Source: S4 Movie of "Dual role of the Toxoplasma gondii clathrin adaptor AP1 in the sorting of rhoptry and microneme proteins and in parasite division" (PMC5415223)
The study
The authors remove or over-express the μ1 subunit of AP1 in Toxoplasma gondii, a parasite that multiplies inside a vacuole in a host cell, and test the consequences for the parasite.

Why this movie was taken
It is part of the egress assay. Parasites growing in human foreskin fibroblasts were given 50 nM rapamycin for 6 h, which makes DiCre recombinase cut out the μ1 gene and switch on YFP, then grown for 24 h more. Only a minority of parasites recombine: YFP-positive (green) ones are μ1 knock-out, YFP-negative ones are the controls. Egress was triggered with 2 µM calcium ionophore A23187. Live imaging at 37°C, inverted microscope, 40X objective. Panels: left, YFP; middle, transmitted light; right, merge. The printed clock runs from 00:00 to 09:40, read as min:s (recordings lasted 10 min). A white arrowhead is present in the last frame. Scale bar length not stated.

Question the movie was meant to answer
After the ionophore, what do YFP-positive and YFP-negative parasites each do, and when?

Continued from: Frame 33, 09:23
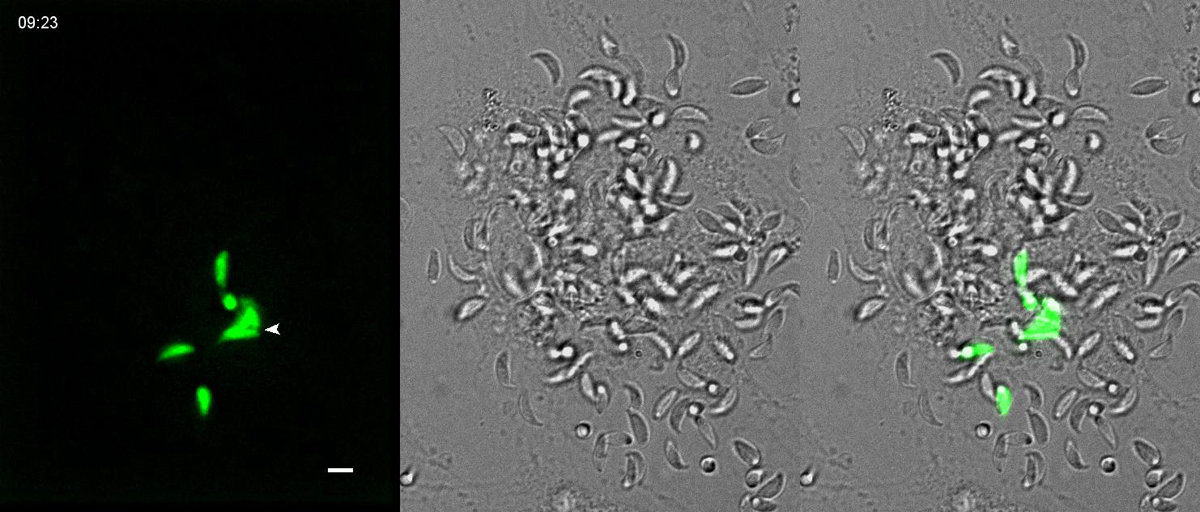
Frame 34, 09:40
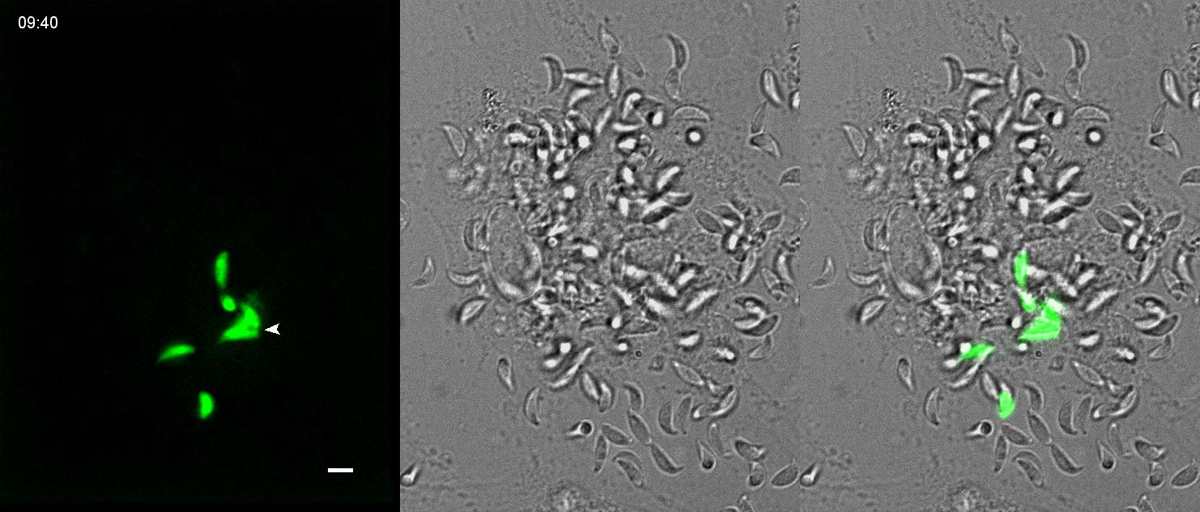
The μ1 knock-outs end the recording still loosely clustered, while many controls have spread beyond the host cell on several sides and many others still lie, nearly motionless, over its remains. In these last 17 s the lower escapee stops swinging and changes from a tapered profile to a half-moon, flat on one side and bulging on the other, so it has probably rolled about its long axis or tilted back into focus. Its lower end slips only about a tenth of a body length, so a tether there remains possible. The wedge, slender parasite and other escapee hold their places.

An isolated control beyond the far left edge curves and moves about half a length with no neighbour to push it. Other controls regroup below the infected area and at the upper right.

Over the movie, calcium broke up the rosette and carried two knock-outs clear of it, but sustained no long travel. That fits limited adhesin supply after μ1 loss, or sisters that have not fully separated after division. Microneme secretion was not measured, calcium sensing remains untested, and this is one YFP-positive group.

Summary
Toxoplasma* leaves its host when rising calcium triggers microneme secretion and actin-myosin gliding; the secreted proteins help rupture the vacuole and grip surfaces. A23187 imposes that calcium signal. At 00:00 a rosette of about eight YFP-positive μ1 knock-outs sits in a fibroblast packed with YFP-negative controls. By 00:17 some controls are already outside, and as the host cytoplasm collapses more reach open ground, asynchronously, with an upper-left group lagging.

The knock-outs respond, but carry little of this through. They rearrange by 00:17 to 00:35, two leave the rosette between 00:52 and 01:10, and then they stall. At 03:31 one escapee lies about two body lengths further on, and the remaining arc breaks open. Afterwards they mostly pivot or stay put, and at 09:40 they are still loosely clustered. They stay bright and compact, so lysis is unlikely. Too few functional adhesins, through faulty AP1 sorting to micronemes, would explain this. Parasites lacking MIC2 behave alike: with A23187 they rupture the vacuole normally, but only 37% had moved out after 30 min, against 95% of wild type (PMC5473411). The movie measures neither secretion nor calcium, and sisters that have not fully separated could also stay together.

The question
Many YFP-negative parasites egress early, some by 00:17, and by 02:20 they are widespread below and to the upper right; more reach open ground up to 09:40. Many others remain over the ruined cell, and from about 07:00 these are as still as the knock-outs. Most YFP-positive parasites remain near their starting point. Two separate by 01:10, one travels further by 03:31, and the group loosens without scattering. The 02:20 and 04:06 frames show the contrast best, because controls around the knock-outs were then still moving; late on, it lies in who reaches open ground.

The movie answers partly: μ1 loss goes with delayed, incomplete dispersal, not complete paralysis. There is one YFP-positive group, vacuole membranes are not marked, individual controls are not tracked, and some lower-right controls probably come from a second infected cell, so the frequency of the defect, the moment of vacuole rupture and the molecular cause remain open.

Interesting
First, the lower escapee turns repeatedly after 03:31 but barely advances, and from 06:27 it swings about a nearly fixed end. Its motor may work while adhesion is limited to one spot, though neighbours could nudge it, and a control crescent beside it also stays put. Moderately sure; track isolated knock-outs in trail assays and measure MIC2 secretion and surface MIC2.

Second, two knock-outs leave while their presumed sisters stay, and the wedge, with about the area of three parasites, never resolves into individuals. Residual μ1 or older micronemes may be unequally inherited, position may matter, or some sisters may still be joined: in the study's S3 movie μ1 knock-outs end as one merged mass after budding, although no control is shown there. This is a guess; tag μ1, a microneme protein and the parasite membrane, then relate them to each parasite's escape, and vary the time after rapamycin.

Third, the knock-outs loosen only after controls have begun wrecking the shared host cell. Neighbours' secreted PLP1 or mechanical damage might open a vacuole that the knock-outs cannot open themselves, but adhesin loss alone need not prevent rupture (PMC5473411), so they may have opened it unaided. The timing does not decide. Compare host cells carrying only knock-outs with mixed ones, using a vacuole-membrane marker and PLP1-deficient neighbours.

